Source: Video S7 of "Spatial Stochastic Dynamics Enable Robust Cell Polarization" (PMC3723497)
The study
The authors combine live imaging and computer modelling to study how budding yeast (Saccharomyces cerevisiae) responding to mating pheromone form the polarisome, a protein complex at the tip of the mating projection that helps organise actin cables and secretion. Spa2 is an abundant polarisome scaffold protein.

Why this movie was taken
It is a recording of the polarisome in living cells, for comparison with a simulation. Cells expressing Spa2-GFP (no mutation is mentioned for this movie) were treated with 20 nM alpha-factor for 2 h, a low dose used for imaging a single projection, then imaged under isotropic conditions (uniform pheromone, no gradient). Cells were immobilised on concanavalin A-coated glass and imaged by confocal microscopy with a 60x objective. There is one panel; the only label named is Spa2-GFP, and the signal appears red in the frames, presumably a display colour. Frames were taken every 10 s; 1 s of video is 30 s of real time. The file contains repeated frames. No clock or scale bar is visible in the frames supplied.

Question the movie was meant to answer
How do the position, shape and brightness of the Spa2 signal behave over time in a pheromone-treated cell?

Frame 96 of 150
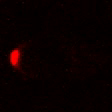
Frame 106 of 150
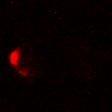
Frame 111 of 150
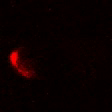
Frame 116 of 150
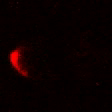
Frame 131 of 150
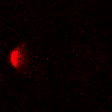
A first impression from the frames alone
A multi-step flank episode: beaded arm, patch, long arm, compact remnant, then diffuse loss while the tip core survives. Seen: from a compact cap (frame 96), a thin, grainy arm of Spa2 appears well back along one flank (101). A distinct patch forms beyond a dim neck (106), then becomes a long arm brighter well back than near the core (111). The arm shrinks to a continuous band ending in a small patch (116), smooths (121), turns diffuse and spreads inward (126), and is mostly gone at 131. At 10 s per exposure this lasts about 50-60 s, the longest and largest excursion here. The core is shortest around 106-111. Known: active Cdc42 helps recruit Spa2, and positive feedback can support competing sites. Inference: this may be an abortive second polarity zone that captured Spa2 locally and then lost to the tip, or a trial reorientation under uniform pheromone. Simple spreading from the core should not leave a distal peak. Focus or tilt could add to the diffuse stage but explains one-sided gain less easily.

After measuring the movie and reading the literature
A brief second polarisome patch beside the tip
In one pheromone-treated yeast cell, the protein marking the growing tip built a separate patch on one side for under a minute, then lost it while the main tip patch stayed put.

What cannot be tested comes first: this cell has no Cdc42, actin or secretion label and no z-stack, so the cause of the event is inferred. The evidence is one cell.

The movie shows the polarisome scaffold Spa2 at the tip of a mating projection in uniform pheromone. It holds 30 independent exposures, each shown five times. The first reader saw an arm on one flank become a patch and a long arm, then vanish in about a minute.

That is there. Spa2 on the lower flank rose from 21 grey levels at frame 96 to 119 at frame 111 and fell back to 24 at frame 131. In frames 106 and 111, and in no other exposure, the outer flank was brighter than the inner flank. Measured against 150 background contours, a separate peak passes in 4 of 30 exposures: three in this event, the third only just, and one on the opposite flank at frame 21. The 'beads' at frame 101 do not pass. The core was at its shortest and the opposite flank at its dimmest at 106-111. The tip held still and the rim was thin, so drift, rotation or gross defocus are poor explanations, but a slight slide into the focal plane remains possible. The event is the largest excursion, not the longest.

The best reading is a brief local build-up of Spa2 beside a persisting tip site. The paper's simulation, with Cdc42 input held constant, makes brief side foci (6 of 31 states), so the reader's second Cdc42 zone is possible but not required. The match is loose: the real patch is broader and stronger than the simulated one, and by frame 116 spreading from the core would serve as well. Transfer from the core is untestable because the core is clipped.

A second Spa2-GFP cell, in the bleaching movie, has a separate flank patch from its first exposure. Its rise was not filmed, and it fades within about six exposures after the bleach, which exchange with bleached protein could explain. It supports the presence of such patches, not their natural turnover.

The paper calls the behaviour 'searching' and describes a tight spot that shifts. It treats multiple foci as the spa2-delete phenotype, though its wild-type Sec3 panel has a side patch. The figures viewed do not plot this movie. Later work calls wild type relatively static (PMC8824340), and transient clusters are known in mating cells and Cdc42 models.

This is a real but modest event: one short-lived second focus in one wild-type cell, a new case of a known kind.

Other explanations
(1) Abortive second active-Cdc42 zone or trial reorientation (first reader), about 20%. For: clusters compete and relocate in mating yeast. Against: it stays on the same projection rim, and in the model no new Cdc42 zone is needed. The deciding test (Cdc42 reporter) cannot be run here. (2) Cortex or an existing patch sliding into the focal plane, about 15%. For: one plane; haze at 126; thickness changes 8 to 10 px. Against: still tip, thin rim at 106-111, gain on one side with loss on the other, unchanged cytoplasm level (8.3-9.1). Deciding test (z-stack) cannot be run. (3) Spreading from the core alone, under 5% for 106-111 (an outer maximum), but adequate for 121-126. (4) Noise or compression, under 2% for 106-111 (twice the largest background control), more plausible for the 101 beads and for 116 in part. (5) Debris or neighbour, under 2%; the arm lies within about 1-2 px of the core's contour.

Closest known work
Nearest: PMC3723497 (opened; source), same movie, 'searching' as a shifting spot, and brief side foci visible in its simulation movie. Left as new: one separate flank patch growing and fading in a wild-type cell in under a minute. PMC8824340 (opened, text only; figures cannot be viewed here): wild-type Pea2-GFP every 10 s for 300 s, 'relatively static, punctate'; kymographs in its Fig 9 may show or lack side patches, unchecked. PMC9027094 (opened): mobile Spa2-labelled sites, and clusters that appear, move and disappear in mating mixes. PMC10569529 (opened): simulated transient competing Cdc42 clusters, not Spa2. Dyer et al. 2013 seen only as a citation, not opened.

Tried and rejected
Overall bleaching or brightness loss (signal does not fall). Stage drift during the event (tip moves about 1.3 px between frames 56 and 91, then is still). Transfer of Spa2 from core to arm: Spearman -0.06, Pearson -0.34, and core clipped, so untestable. 'Longest excursion' and 'beaded arm': not supported. My first use of Video S1 as a fading event is withdrawn: each exposure fills 18 frames, so the fade takes about 6 exposures, roughly 6 s at the stated ~1 fps, and unlabelled exchange with the bleached core could produce it (the model's Spa2 off-rate is 0.35 per s). The upper-flank shoulder at frame 36 fails the background control.

